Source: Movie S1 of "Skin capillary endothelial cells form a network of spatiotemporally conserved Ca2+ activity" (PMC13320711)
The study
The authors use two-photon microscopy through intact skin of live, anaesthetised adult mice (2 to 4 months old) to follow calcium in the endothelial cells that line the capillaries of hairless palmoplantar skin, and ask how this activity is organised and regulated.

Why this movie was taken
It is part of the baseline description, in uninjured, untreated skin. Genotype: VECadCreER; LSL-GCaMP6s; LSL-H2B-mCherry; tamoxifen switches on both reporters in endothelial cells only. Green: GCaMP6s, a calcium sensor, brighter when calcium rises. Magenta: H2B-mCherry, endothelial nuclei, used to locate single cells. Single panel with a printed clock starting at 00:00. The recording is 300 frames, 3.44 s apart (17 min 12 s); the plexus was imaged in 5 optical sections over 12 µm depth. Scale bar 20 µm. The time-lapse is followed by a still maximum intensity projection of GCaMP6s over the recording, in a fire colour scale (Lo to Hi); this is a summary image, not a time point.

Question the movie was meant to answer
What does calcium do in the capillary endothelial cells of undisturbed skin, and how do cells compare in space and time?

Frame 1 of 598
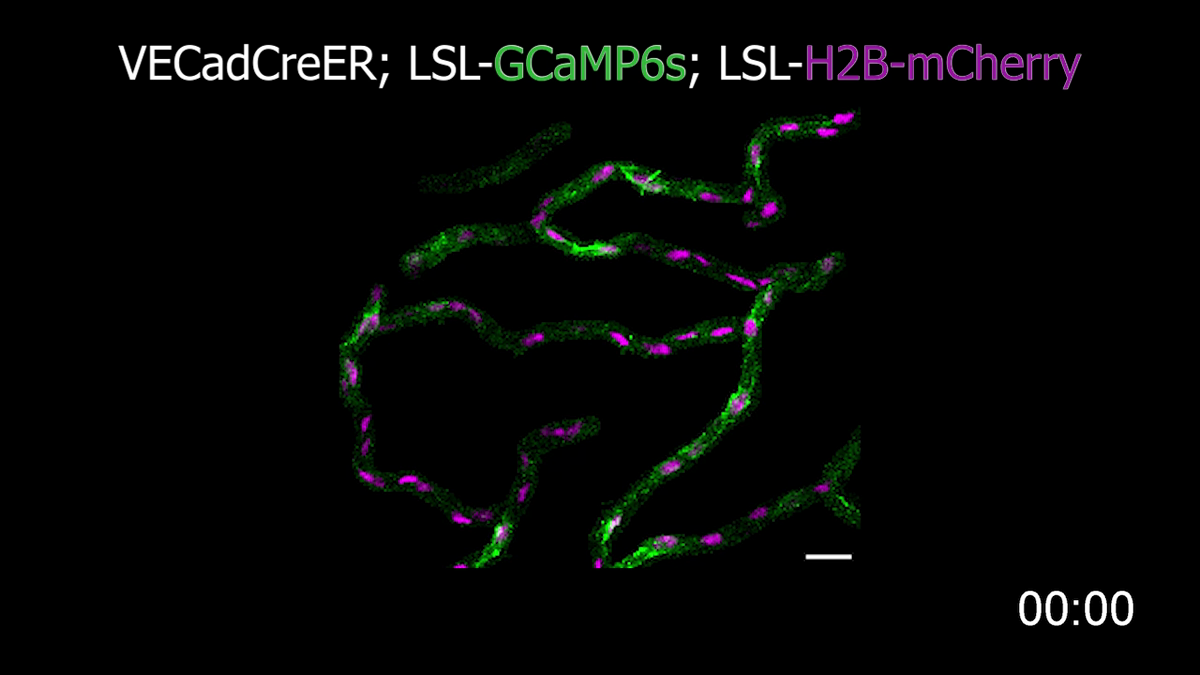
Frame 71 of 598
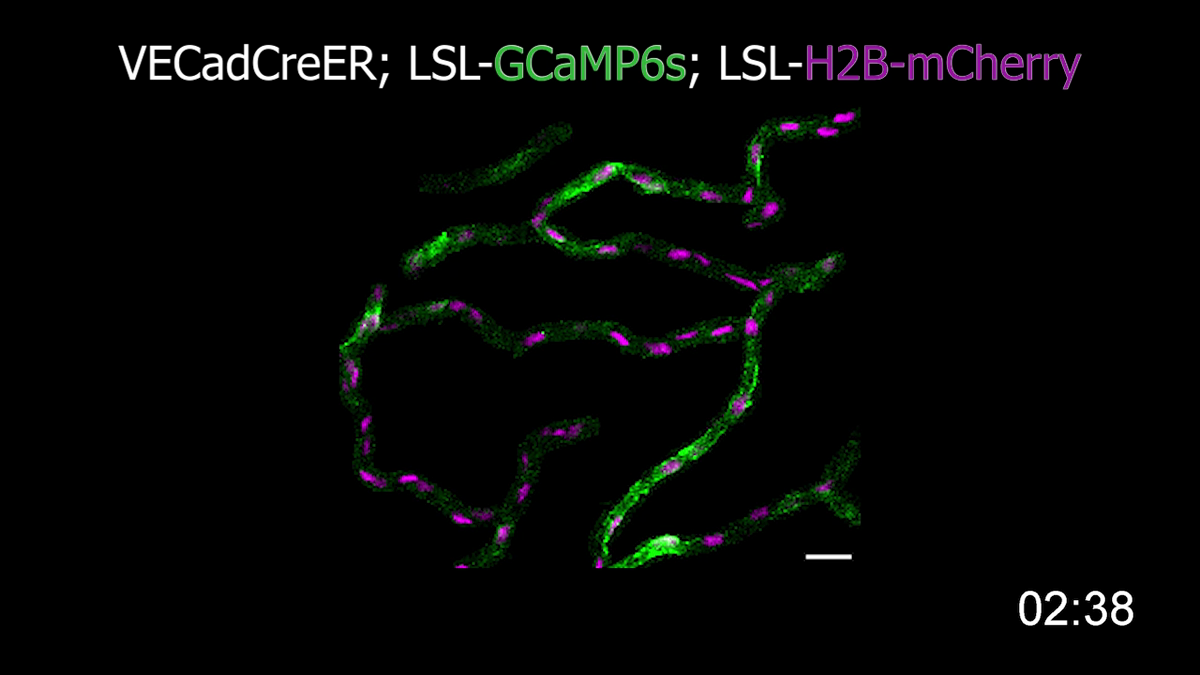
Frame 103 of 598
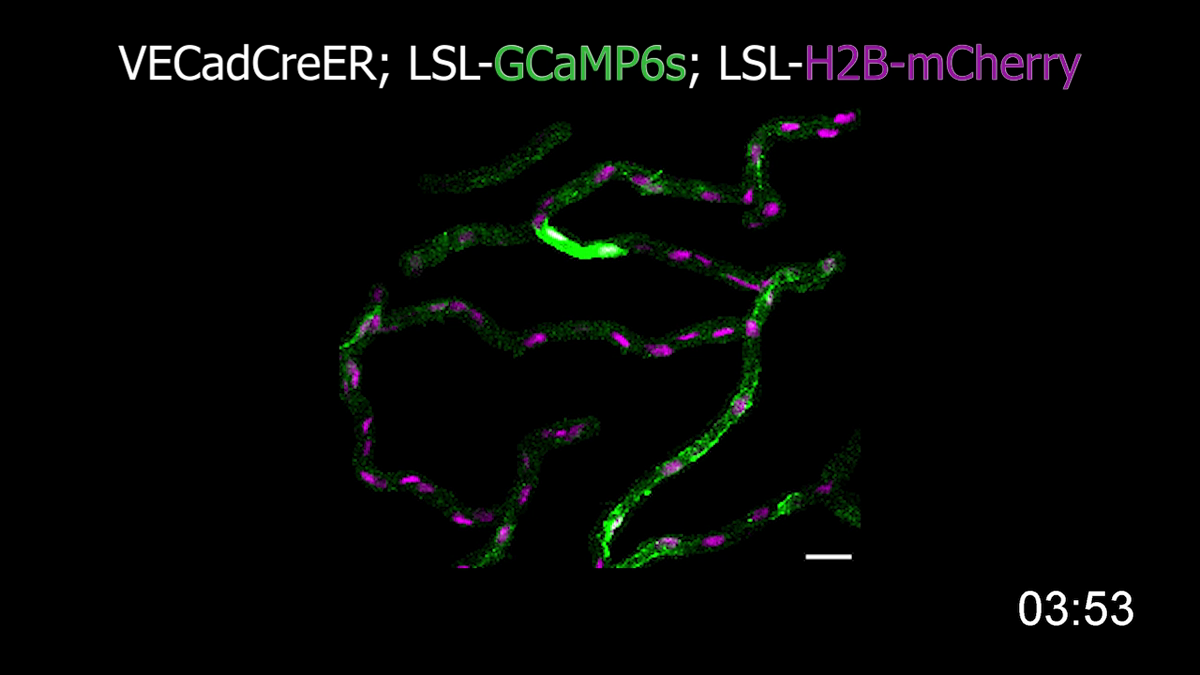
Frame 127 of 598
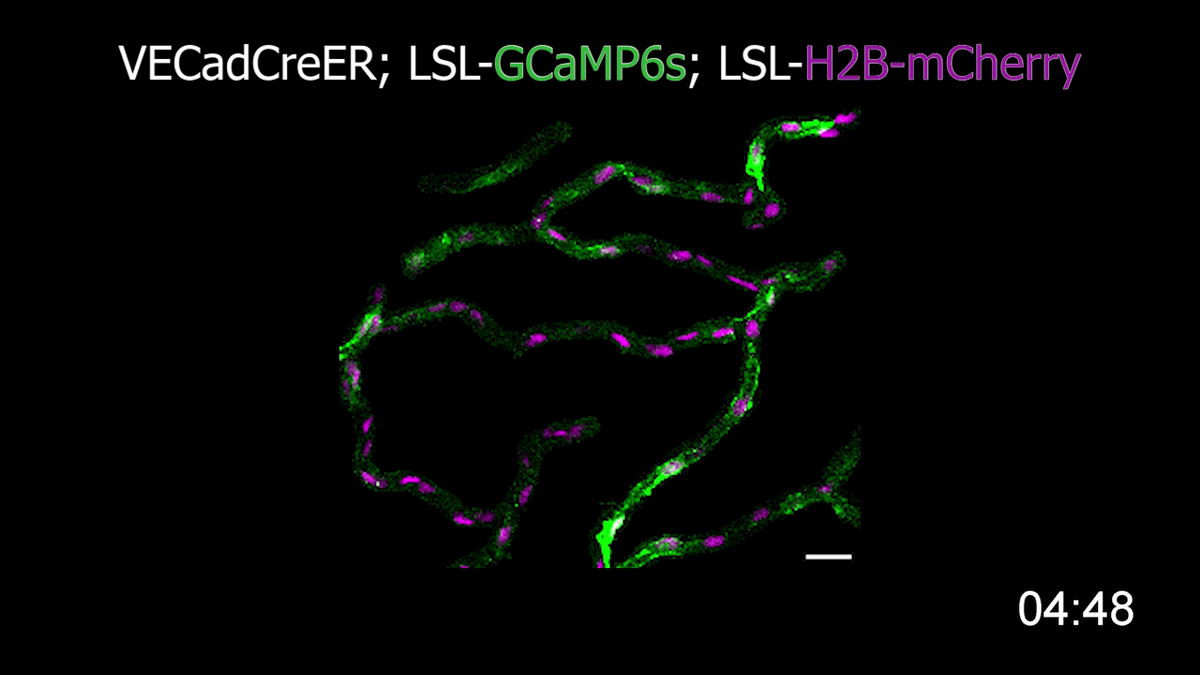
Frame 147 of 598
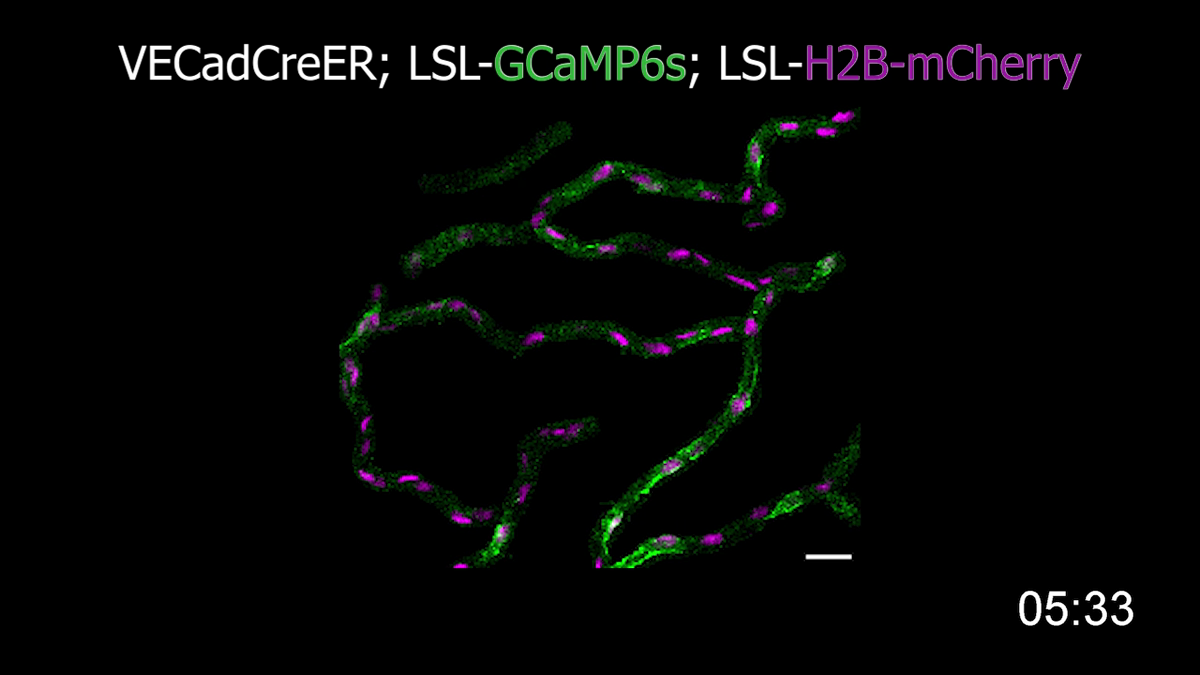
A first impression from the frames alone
Thin oblique lines of GCaMP6s switch on briefly and repeatedly at the same two sites, crossing the vessel rather than filling a cell. Seen: near the apex, crossing or spur-like lines appear at 00:00, 03:53, 05:23, 10:12 and 13:11. At the other site, an oblique line roughly 10 µm long appears at 01:08, 10:12, 13:49 and 17:05, and the summary projection keeps it as a line reaching across the gap toward the bend. They are absent in many sampled frames between. The notes set these streaks aside, but return to the same place at the same angle suggests a fixed structure. Inference: thin endothelial processes, folds or overlapping cell margins with their own calcium microdomain, or a fine intercapillary bridge. Another labelled cell, or a repeated tissue displacement, could also produce them. Calcium confined to a fine process while the cell body stays dim would be a different level of organisation from whole-cell firing.

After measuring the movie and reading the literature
Thin capillary-wall strip flashes calcium alone
In one recording of resting mouse skin capillaries, a strip of labelled wall about 2 µm wide and at least 11 µm long lit up with calcium seven times at the same place and angle while the wall and nuclei around it did not rise with it; a second strip did so too, but shared some signal with its neighbouring nuclei.

The lines are real, but only one is cleanly separate from its surroundings. The test that would settle what it is, single z sections with membrane and pericyte labels, cannot be run on this movie.

In undisturbed paw skin, a strip about 2.3 µm wide and at least 11.5 µm long crosses the upper limb obliquely where it meets the bend. It lights up in seven episodes over 17 minutes, lasting from one frame to about 38 s, at the same place and angle. In 0 of 7 does one of the three nearest nuclei fire within a frame, no nucleus of 50 correlates above 0.11, and wall 3.5-6 µm away stays low in 7 of 7. Immediate flanks do brighten, probably by blur. One episode, at 10:19, is weak and coincides with a small shift and with the other site.

The second site, near the apex, is a band whose spurs on opposite vessel edges rise together (r = 0.60; 11 of 19 weak-threshold episodes shared). It is not independent: it correlates with the adjoining nuclear area at 0.31 against a null of 0.21.

Displacement is a poor explanation: the image moved at most 0.5 px at 5 of 7 peaks. The lines are oblique, so they are not scan lines. A whole-field search recovers both; scrambled timing leaves 1 of 17 candidates here, but up to 12 of 36 elsewhere, and many candidates are cell edges. I make no claim about how common strips are.

No other crossing strip was verified individually in the three movies opened. A thin strip in S2 that runs along its branch fired 14 times, and 19 times at the same place a day later; it was independent of nearby nuclei on day 1 but not on day 0. Site matching exceeds chance over one day (4 versus 0.8) and is zero over two weeks.

The likeliest reading is a thin margin or wrap of an endothelial cell with local calcium. Cell identity, parent cell and mechanism are untested; a narrow cell, a parent outside the stack, or a rare labelled pericyte remain possible. The bridge idea cannot be tested because the display is masked.

The paper counts at nuclei or on a 7.6 µm grid; Figs 1, S1 and S2 show no marked strip, although Fig. 1A holds faint traces. Local capillary endothelial calcium is known in brain. What is left is a new setting and shape, resting on one strong example.

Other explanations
1. Whole-cell event in a narrow cell, or the visible edge of a cell whose nucleus is outside the 12 µm stack: about 0.25. For: no nucleus of 50 follows B (best r 0.11), which fits a parent outside the stack as well as a silent parent. Not excluded.
2. Rare recombined pericyte or perivascular cell: about 0.1. For: brain capillary pericytes show asynchronous process microdomains; A is a transverse band. Against: VECad driver. Not testable here.
3. Tissue displacement: about 0.02. Against: at most 0.5 px at 5 of 7 B peaks. The 10:19 event alone could be affected.
4. Noise, scan line or compression: below 0.02. Against: oblique, recurrent, scrambling null.
5. Labelled blood cell: about 0.01. Against: exact return over 17 min.
6. Intercapillary bridge: cannot be tested, display masked outside vessels.

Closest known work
Nearest opened: PMC10441279 (passages), in vivo brain capillary endothelium with Cdh5-GCaMP8; describes local IP3R events, from brief proto-events to compound events, at active sites. Same: local capillary endothelial calcium at sites. Left as new: skin, and a fixed thin strip across the tube repeating over 17 min.
PMC4233915 (opened, passages): arterial endothelial pulsars around nuclei and at myoendothelial projections, and TRPV4 sparklets. Same: recurrent local events, some in projections. Differs: arteries.
PMC8294852 (opened, passages): brain capillary pericyte process microdomains. Differs: mural cells.
PMC13320711 (source, opened); PMC12393453 (its preprint, not opened).
PMC6119192: abstract only; thin junctional lamellipodia in zebrafish, no calcium in the abstract.
Could not be opened (not in the open collection): Longden 2021 PMC8294755 and Isshiki 1998 PMC20204 (by title, endothelial waves starting at caveolin-rich cell edges). Either could be closer than those above.

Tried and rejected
First detector with averaged flanks: 70 sites, 8 after scrambling; discarded. Stricter version gave no output; lighter rewrite used. Scrambling still leaves 12 of 36 sites in S4 control and 5 of 13 and 5 of 17 in S3, so counts are no census. Day 0 to day 14 matches that looked plausible by eye failed the registered test (0). S2 spur near (428,402), clear on day 0, is not recovered on day 1. My earlier wording that strips in general fire independently was narrowed to B after a check. Six of seven literature searches matched poorly for endothelial strips (38 are the six run; I miscounted seven before), so absence from print is weakly tested.

